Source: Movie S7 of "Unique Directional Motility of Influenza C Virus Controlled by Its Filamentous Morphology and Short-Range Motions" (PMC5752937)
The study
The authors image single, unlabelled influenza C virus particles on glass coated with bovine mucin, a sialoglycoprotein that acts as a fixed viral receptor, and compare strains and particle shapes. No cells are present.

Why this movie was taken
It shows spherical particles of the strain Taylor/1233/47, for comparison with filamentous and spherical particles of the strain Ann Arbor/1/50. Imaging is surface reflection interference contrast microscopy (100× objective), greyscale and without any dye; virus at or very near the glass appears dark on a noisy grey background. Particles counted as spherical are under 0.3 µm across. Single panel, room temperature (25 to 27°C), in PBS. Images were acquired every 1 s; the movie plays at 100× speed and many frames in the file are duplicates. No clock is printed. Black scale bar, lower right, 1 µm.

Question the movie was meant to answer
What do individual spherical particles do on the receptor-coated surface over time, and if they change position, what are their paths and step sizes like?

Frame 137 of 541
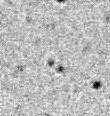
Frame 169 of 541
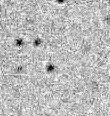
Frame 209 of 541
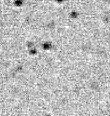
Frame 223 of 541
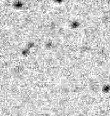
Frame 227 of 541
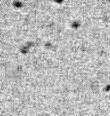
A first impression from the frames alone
Virions look pale on mucin that a virion occupied earlier, a possible lasting trace of receptor loss. Seen: at 325 the right-hand sphere is pale within about 0.1 µm of where the first lower-right sphere stood at 109. The central sphere is dark at one site from 337 to 371, leaves by 373-386, and is pale when back at nearly the same site at 402-403. The sphere at 493-525 stays pale within about 0.3 µm of the track seen at 93. Known: mucin receptors here are fixed to glass, and HEF's esterase destroys them, so depletion should persist. Inference: a weaker hold on used ground would be an optical sign of the enzyme that the notes call invisible. Against it, the central sphere is dark at 417-429 close to a site occupied near 137, and some paling (223, 493) has no clear earlier visitor.

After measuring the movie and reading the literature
Pale virus flicker: surface memory not supported
Single influenza C particles do switch between dark and pale, but 48 of 64 pale spells in this movie were on ground where no tracked particle had been before, so it gives no good evidence that earlier visitors left a lasting weak spot.

The test that would decide this, spherical Taylor virus with its esterase blocked, is not among the paper's movies. What follows concerns one Taylor movie, with S6 and S8 for comparison.

Spherical influenza C virions creep over mucin-coated glass and appear dark when close to it. The first reader saw three virions looking pale on ground used earlier and suggested that the viral esterase leaves a lasting bare patch.

The pale frames exist. The right-hand sphere falls from 205 to 120 at frame 325 and is back at 222 one frame later; the central sphere fades to 103 by 408. Their link to earlier visits is poor. At 326-329 the right-hand sphere is dark about 1 px from the same earlier position. The central one is pale at 321-329 and dark at 331 on one site. The lower-right arrival is pale in 53 of 53 detections, 0.27 µm from the older track and mostly on fresh ground.

Over all tracks, 48 of 64 pale episodes are on unvisited ground. Revisited frames are pale 22.5% of the time, fresh ones 15.6%. This excess goes against my reading: a track bootstrap puts it at 0.01 to 0.15, and no single track carries it. Yet it is not specific to the past. Pixels visited only later show about as much (past minus future 0.051, -0.06 to 0.14), and visits by a different virion give -0.045, though from only 4 tracks. Nor do virions fade significantly while sitting over their own enzyme (32 dwells). Lingering particles that both return and flicker would explain this; that is inference.

In S7 brief paling goes with movement: 32 of 44 short episodes span a shift over 2.5 px, beyond all 2000 track-matched draws. Twelve do not, and the link is weak in S8 (7 of 20) and nearly absent in S6 (4 of 28), so I claim it for S7 only. It fits the loose-binding step proposed for influenza A (PMC5366856), with motion blur contributing. That pale means lifted is untested.

The source paper proposes receptor-loss memory, says direct evidence is missing, and argues that this fast strain leaves most receptors behind. It does not analyse contrast. Trails of cleaved receptor have been imaged for influenza A (PMC6516830), so a trail would not itself be new.

Verdict: flicker confirmed; the memory reading is not supported, though a small effect is not excluded. Few revisits, unknown earlier history and merging particles limit the test.

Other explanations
A. Lasting receptor loss makes later visitors pale, about 10%. For: the past-visit excess is positive at 3-6 px (p 0.017-0.035 with 10 s absence) and the track bootstrap excludes zero at 3 px for both absences (0.01-0.15, 0.01-0.14). Against: pixels visited only LATER show a similar excess; past minus future is 0.051 (-0.06 to 0.14) at 3 px/10 s and -0.044 (-0.13 to 0.06) at 3 px/30 s, so no excess specific to the past. Visits by a DIFFERENT virion, the cleaner test, give -0.045 (-0.24 to 0.11), but from only 4 tracks, so this is weak. No significant fading in dwells.
B. Particles that linger both revisit pixels and flicker, giving a link that looks the same in either time direction. For: past and future similar. About 70% as the source of any excess; the circumstances of lingering were not tested separately.
C. Motion blur. For: shift in short episodes. Against: pale dwells of 5-16 s near one place. Likely part of one-frame events.
D. Intrinsically pale particle or debris for the lower-right arrival, about 75%: 53 of 53 pale, mostly fresh ground; static weak spots exist.
E. Focus or illumination. Against: at 325 the top-left particle stays 250; global mean 184-188. Under 3%.
F. Identity swap or loss plus new arrival. Not excluded; two particles are merged or touching near the centre at 373-390, so the sphere at 402 may not be the one at 371.

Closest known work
Nearest: PMC6516830 (opened in passages): on fixed fetuin a lectin against the cleaved product reveals trails left by moving filamentous influenza A, so lasting receptor loss is already directly shown; other virus and enzyme, and no test of later visitors' contrast in the passages read. PMC5752937 (source, opened): same movie, same memory hypothesis, no contrast analysis. PMC5366856 (opened in passages): influenza A alternates tight and loose binding and moves while loose; fluorescence, not interference. PMC10214370 (opened in passages): mobility and dissociation on prepared receptor gradients. PMC6107293 (search abstract only): neuraminidase-dependent rolling. Left as new: only the unreported sphere flicker with jumps in S7, which fits the known loose-binding model.

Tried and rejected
Visitation map at 2, 3, 4, 6 px and 10 or 30 s absence, circular-shift null, planted control. Past/future, any/other visitor, leave-one-track-out in S6, S7, S8: leave-one-out in S7 at 3 px/10 s keeps the past excess at 0.064-0.115, which goes against my reading; in S6 the 2 px/10 s excess (0.301, p=0.042) drops to 0.09, S6 other-visitor excess is 0.213-0.293 at 3 px (p 0.05) but falls to 0.00-0.02 without one track, and its 3 px/30 s future excess (0.242) exceeds past (0.068). Track bootstrap and duration-matched jumps. Dwell fading: small, not significant; some dwells do end pale (232 to 88, 210 to 119), others end dark (96 to 244). S2 around the antibody (white circle seen near frame 129): pale fraction 0.060, 0.128, 0.092, 0.057, 0.086 in successive windows from frames 1, 101, 201, 401, 601, while 10-sample displacement falls from 3.08 to 1.00 px; flicker persists, but strain, crowding and lost motion make it a poor test. No duplicate frames detected. First call-8 script failed and was rerun. Limits: history before frame 1 unknown, few independent revisits, tracks may swap.

